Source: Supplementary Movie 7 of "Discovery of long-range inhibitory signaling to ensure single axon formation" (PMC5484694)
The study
The authors culture hippocampal neurons from mouse embryos and ask how a neuron comes to have one axon while its other, shorter processes (minor neurites) do not become axons. One tool is LOVTRAP: a Zdk1-tagged protein is held on mitochondria by NTOM20-LOV2 in the dark and is designed to be released by blue light.

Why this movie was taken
It is a control in the optogenetic experiment. The neuron, at 3 to 4 days in vitro, was transfected with a kinase-dead mutant of LOVTRAP-Rho-kinase (mCherry-tagged catalytic domain without kinase activity). The cell body was irradiated with 488-nm light within a 20-µm square every 5 s; the white square in the frames appears to mark this region. Red should be the mCherry-tagged protein, over a grey image that looks like transmitted light. Single panel, confocal. Frames are stated to be every 5 s; there is no printed clock or scale bar, and the total duration of this file is unsure.

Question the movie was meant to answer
What, if anything, happens to the shape of the neuron and the length of its processes while the cell body is illuminated?

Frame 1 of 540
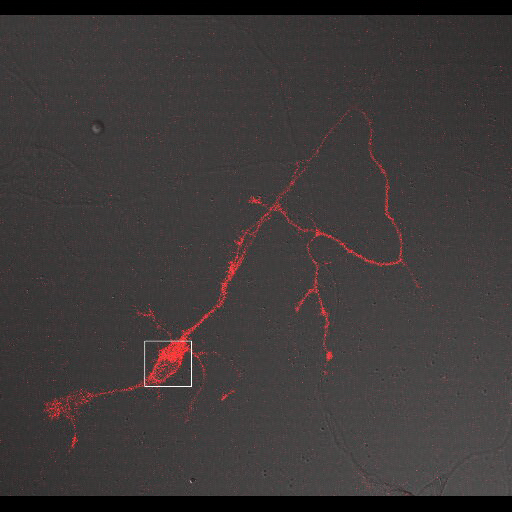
This hippocampal neuron already looks polarised: one process, probably the axon, runs far from the cell body, loops back and branches, while several much shorter processes, probably minor neurites, leave the soma. If the square is 20 µm wide, the long process covers well over 200 µm, whereas the neurite on the opposite side reaches only about 40 µm and ends in a broad, growth-cone-like spread with a side branch.

Neurite length reflects a balance between microtubule and actin assembly, which drives extension, and actomyosin contraction, which favours retraction. In other work, RhoA activates Rho-kinase, which raises myosin II activity by phosphorylating myosin light chain and inhibiting its phosphatase. Here the released catalytic domain should be unable to phosphorylate these targets, so the control asks whether light, protein release or expression alone alters the cell.

The mCherry-tagged mutant is concentrated in the soma around a dimmer oval, probably the nucleus, and reaches the distal branches. That fits mitochondrial tethering, since neuronal mitochondria occupy soma and neurites, but the grainy signal cannot separate tethered from free protein. The soma is elongated and the processes are continuous, without obvious beading or fragmentation, giving a healthy-looking baseline.

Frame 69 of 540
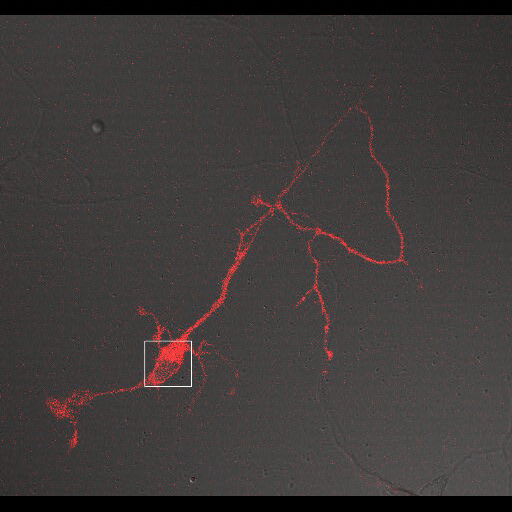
The illuminated neuron keeps its overall shape and its polarity for roughly 5–6 min (if frames are 5 s apart), while its smaller processes keep remodelling. The probable axon still follows the same loop with its branches in place, and the opposite neurite stays about as long while its growth cone changes shape. The outer of the two thin curved minor neurites beside the soma begins to lose its bright distal knob: some of the signal slips back toward the bend, and the tip draws in from about 39 to 36 µm. That is small so far and could be local actin withdrawal.

Close to the soma, the short neurite next to the axon base changes course and swells near its root, and a fan of small projections opens at the base of the curved neurites. These are probably filopodia or lamellipodia. On the axon's descending branch, a fine projection first reaches toward the parent axon by about 4–5 min. So release of the inactive domain, if it occurs, has not triggered general shortening, and the light dose has not stopped motility. With no unilluminated baseline here, neither the sprouting nor the slight withdrawal can be attributed to light. The dim nuclear oval persists and release itself cannot be judged.

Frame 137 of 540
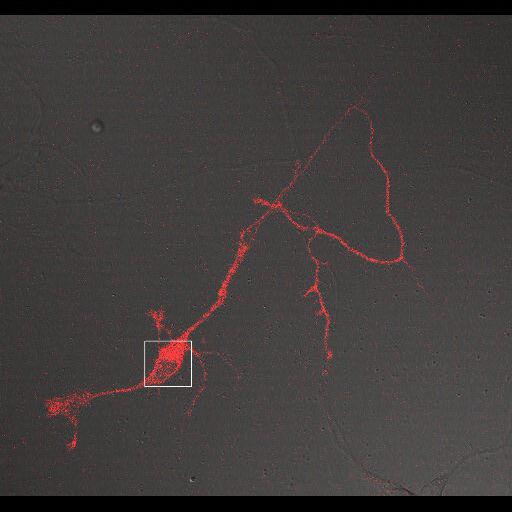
One thin minor neurite starts to shorten in earnest, while the neuron keeps its overall layout through about 11 min (at 5 s per frame). The outer curved neurite beside the soma loses its end beyond the bend, going from about 36 to 27 µm, and keeps a small bright spot at the new end. Its inner neighbour hardly changes, so two neurites rooted side by side behave differently.

The short neurite beside the axon base loses its thin bent tip and becomes a stubbier, forked end, yet a swelling travels outward along its shaft from about 5 to 13 µm, resembling the growth-cone-like actin waves of other hippocampal neurons, although mCherry does not mark actin. On the axon's descending branch, a side twig first swells at its tip, then shortens to roughly half its length as a small projection appears just below it.

These changes probably reflect local actin turnover, with membrane and cytoplasm withdrawing into the parent shaft; endogenous myosin II could contribute. The twig lies over 60 µm from the soma and one neighbouring projection grows as it shrinks, and the opposite neurite holds its length, which argues against a cell-wide contraction. Thus a minor neurite can retract with only kinase-dead protein present, so the shortening of one neurite would not by itself be good evidence of Rho-kinase action.

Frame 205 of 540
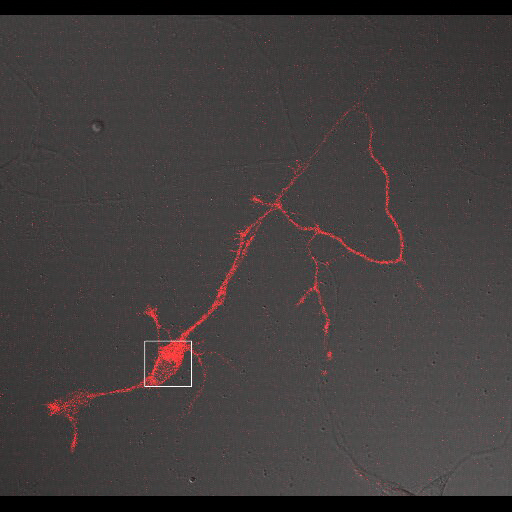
The neuron regrows a twig it had partly withdrawn, while the illuminated soma and main shafts hold their shape through about 17 min (at 5 s per frame). On the axon's descending branch, the shortened side twig broadens into a small growth-cone-like end, then thins and lengthens from about 7 to 12 µm, while the tiny projection below it is gone by the end. The earlier shortening was therefore reversible, probably a cycle of actin protrusion and withdrawal.

The outer curved neurite shows no such recovery. It rests at its bend, about 26 µm from its root, until around 16 min, then begins to draw back along its own track. Its inner neighbour stays close to its former length.

The swelling in the neurite beside the axon base moves on to about 17 µm, near the end of the thick shaft, where the tip alternates between forked and pointed. On the proximal axon, a flank that already bore fine spikes swells further and then carries several sharper ones, probably filopodia growing from a local actin-rich patch. The opposite neurite reshapes its growth cone without losing length. Retraction is thus confined to one thin neurite, with no coordinated, soma-driven shortening under the kinase-dead protein.

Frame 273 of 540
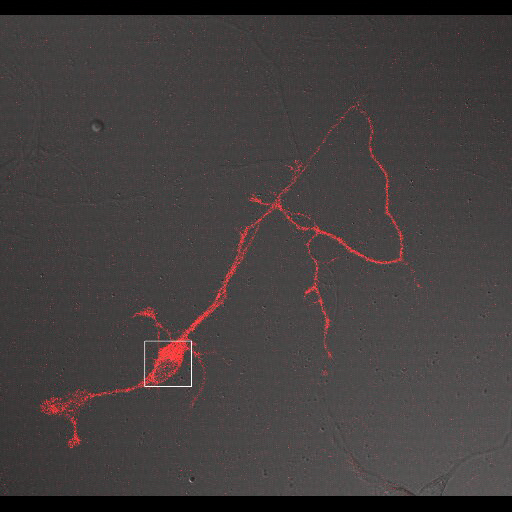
The outer curved minor neurite retracts steadily, while the soma, long axon and opposite neurite persist through about 23 min (at 5 s per frame). It withdraws from roughly 20 to 13 µm along its own track, and the transmitted-light trace of the process shortens too, so this is real retraction and not only fading mCherry. Its total loss is now about two thirds of its starting length, at an average of about 1.2 µm/min. The inner curved neurite beside it keeps its length, so the cause is more likely local (adhesion, microtubule loss or endogenous actomyosin) than a signal shared across the soma.

The axon's side twig shortens again, broadening and forking before it ends as a stub with a small projection just below. This second cycle at the same site supports reversible protrusion and withdrawal there. The neurite beside the axon base, once its travelling swelling has come to rest near the end, sends its tip out sideways as a fine point, gaining about 6 µm.

On the proximal axon the spikes mostly withdraw, and a separate thickening moves back toward the soma, from about 18 to 9 µm away, at roughly 2 µm/min. The opposite neurite rounds its growth cone and its side branch becomes bulbous. Soma illumination with the kinase-dead protein therefore produces no general shortening, but it does coincide with the loss of most of one minor neurite.

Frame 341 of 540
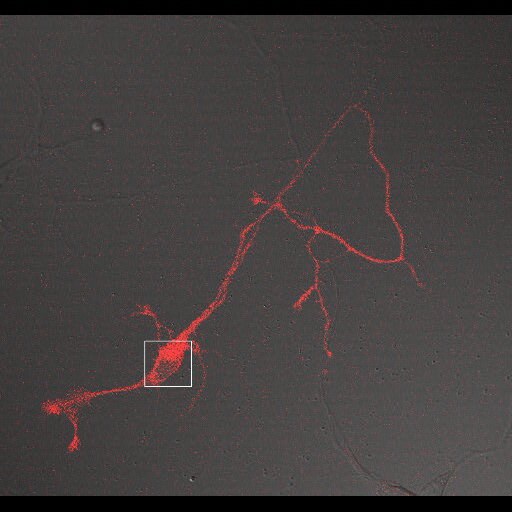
The neuron shifts its activity to the root of the curved neurites, while its main layout holds through about 28 min of soma illumination (at 5 s per frame). The thickening in the proximal axon continues back to the soma and merges there at about 25 min. Around the same time, a fan of small spikes and veils spreads from the soma edge at the root of the curved neurites, then condenses into a thicker root on the inner one. The outer curved neurite gets no such swelling and is left as a stub of about 11 µm. Actin-rich material may have passed from the axon base to this site, but the timing alone does not show that.

The axon's side twig lengthens from about 7 to 12 µm, broadens and shortens to a blunt end, then extends again to about 13 µm. This further cycle supports repeated local protrusion from one site, probably driven by actin and its membrane supply. The small tuft on the axon's upper segment withdraws.

The opposite neurite spreads its growth cone and then narrows it, without shortening appreciably, while the neurite beside the axon base repeatedly re-forks its tip. Gains and losses thus coexist in one cell, as expected if the inactive kinase domain imposes no overall contractile signal, although release itself remains unverified.

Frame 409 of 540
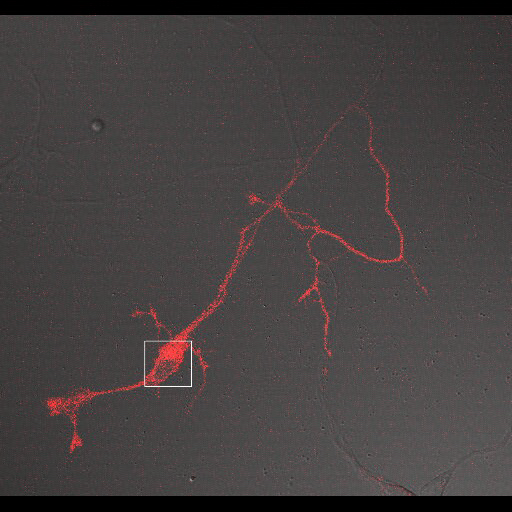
The neuron sends a swelling into one of its minor neurites, while the axon and overall layout persist through about 34 min of soma illumination (at 5 s per frame). The root of the inner curved neurite thickens and its front advances to about 10 µm, roughly a third of the way along, where it nearly stalls and puts out short side spikes; the faint distal part stays in place. This resembles the start of a growth-cone-like actin wave, which in other hippocampal neurons arises at the neurite base and moves toward the tip (PMC5741660). Mitochondria bearing the tethered protein could also be entering, and mCherry cannot separate these. Either way, a neurite rooted beside the illuminated soma is thickening without shortening, while its outer neighbour stays a stub of about 11 µm.

Elsewhere, the opposite neurite remodels its growth cone, and its side branch narrows at the end, then fans out again. The axon's side twig trades its broad end for thin spikes with slight shortening, and the branch at the axon's far bend lengthens by a few micrometres. With the kinase-dead protein, local remodelling still yields no coordinated retraction.

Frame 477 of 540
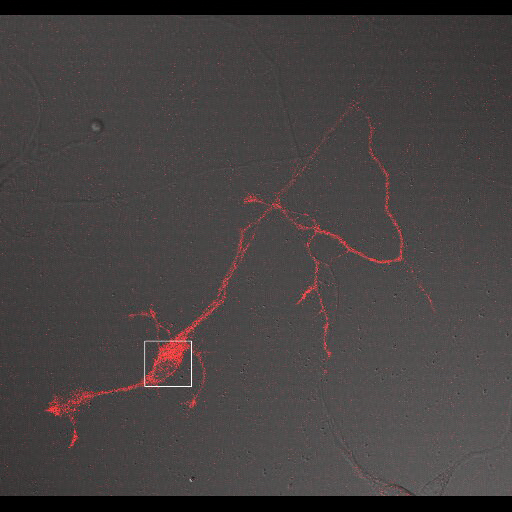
The inner curved neurite carries its swelling nearly to the tip by about 40 min of soma illumination (at 5 s per frame). After its stall about a third of the way out, the front runs roughly 15 µm in about 3 min and then slows, and the shaft behind it thins again. By the end a spiky, growth-cone-like enlargement sits just behind the tip. Actin waves in other hippocampal neurons average 2–3 µm/min (PMC4805541); this run is faster, near 5 µm/min, but including the stall the average is close to theirs. Such waves often pull the growth cone back as they approach (PMC5741660), yet this tip holds its position. mCherry does not mark actin, so mitochondrial transport could still contribute.

The branch at the axon's far bend extends by another 4 µm or so, and the short branch at the axon's crossing point fans out and advances about 2 µm. The axon's side twig sheds its spikes and the neurite beside the axon base forks and re-forks. The opposite neurite keeps its length, while the outer curved neurite's stub shrinks a little further. Growth and outward delivery thus continue alongside the inactive kinase domain, with no general retraction.

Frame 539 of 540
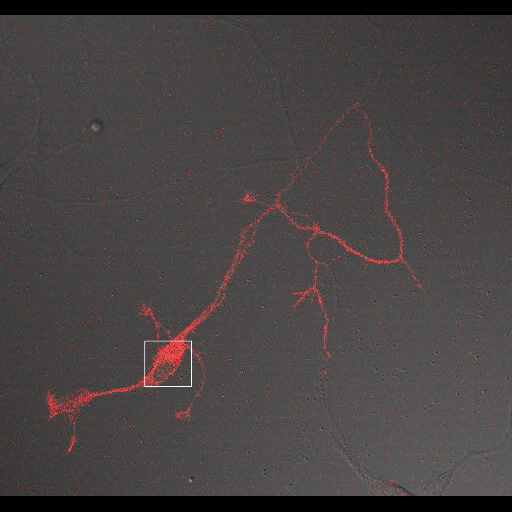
The inner curved minor neurite now lengthens as the travelling swelling merges with its tip. The tip advances about 4 µm, mostly within the first 2 min, then holds its gain and turns sideways as a small spread end through about 45 min of soma illumination (at 5 s per frame). In younger hippocampal neurons, arrival of an actin wave was followed by a growth spurt (PMC4805541), though another study found no net gain in length from such waves (PMC5741660). The sequence here fits a wave-linked advance, but one event in a cell without an actin label cannot decide between them.

Elsewhere, growth is offset by withdrawal. The branch at the axon's far bend gives back roughly the 4 µm it had just gained, and the neurite beside the axon base loses its fine lateral tip. The axon's side twig re-forks, and the opposite neurite widens its growth cone without shortening. The outer curved neurite remains a stub of about 7 µm.

The neuron thus ends with its soma, axon and larger neurites intact but with one thin minor neurite largely lost. Expression plus this light dose did not cause general retraction here, but without visible release or an active-kinase comparison, this movie alone cannot show what kinase activity would do.

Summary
Neurite length depends on cytoskeletal assembly and membrane supply, opposed by actomyosin contraction, which Rho-kinase normally strengthens. Here the soma was illuminated in a neuron carrying a kinase-dead domain that should not phosphorylate its targets. Through about 45 min (at 5 s per frame), the neuron kept its soma shape, long looping probable axon and roughly 45-µm opposite neurite, while its fine processes remodelled out of step.

The main loss was local. The outer thin curved neurite beside the soma shortened from about 39 to 13 µm by 23 min and ended as a stub of about 7 µm. Its inner neighbour kept its length. Swellings travelled outward in two other neurites: beside the axon base from about 6 to 17 min, followed by a sideways tip extension of about 6 µm, and along the inner curved neurite from about 28 to 41 min, followed by an advance of about 4 µm. A third moved back down the axon to the soma by about 25 min. The axon's side twig cycled between about 7 and 12–13 µm.

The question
During soma illumination, the neuron showed no soma collapse or coordinated neurite retraction. Frames 1, 137, 273, 409 and 539 show the axon and opposite neurite keeping their length. Frames 1, 137, 205 and 273 show the clear exception, the outer curved neurite, whose transmitted-light trace shortens with the mCherry signal, so it truly retracted. The other three minor neurites end slightly longer or unchanged, yet the summed length of the four falls by about a fifth because of this one.

The movie answers the question clearly for this cell: large processes are stable, and one minor neurite retracts without added kinase activity. It only partly supports the control, because mCherry does not reveal release from mitochondria, there is no dark baseline, and this is one neuron. A claim for active kinase must therefore rest on matched cells and on several neurites per cell.

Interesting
1. Two curved neurites rooted side by side had opposite fates: the outer retracted at about 1.2 µm/min over the first 23 min, while the inner later received a swelling and grew (frames 1–273, 330–539). They may compete for material, or the outer may simply have lost adhesion or microtubules. The divergence is clear, its cause a guess. EB3 and adhesion imaging, with and without light or a myosin II inhibitor, would test this.

2. Swellings moved outward in two neurites (about frames 70–205 and 330–490), and one moved toward the soma in the axon (about frames 225–300) before a burst of protrusions at the root of the curved neurites. Outward ones resemble actin waves, which in other hippocampal neurons move almost only outward (PMC4805541), so the soma-directed one is unusual. The movements are clear, their identity moderately likely. Imaging Lifeact with a mitochondrial marker would separate waves from organelle transport.

3. The axon's side twig repeatedly withdrew and regrew from one site (frames 69–539). A stable microtubule or adhesion patch may maintain it as a branch point. Recurrence is clear, but the mechanism is a guess. EB3 and actin imaging, then local microtubule depolymerisation, could test this.

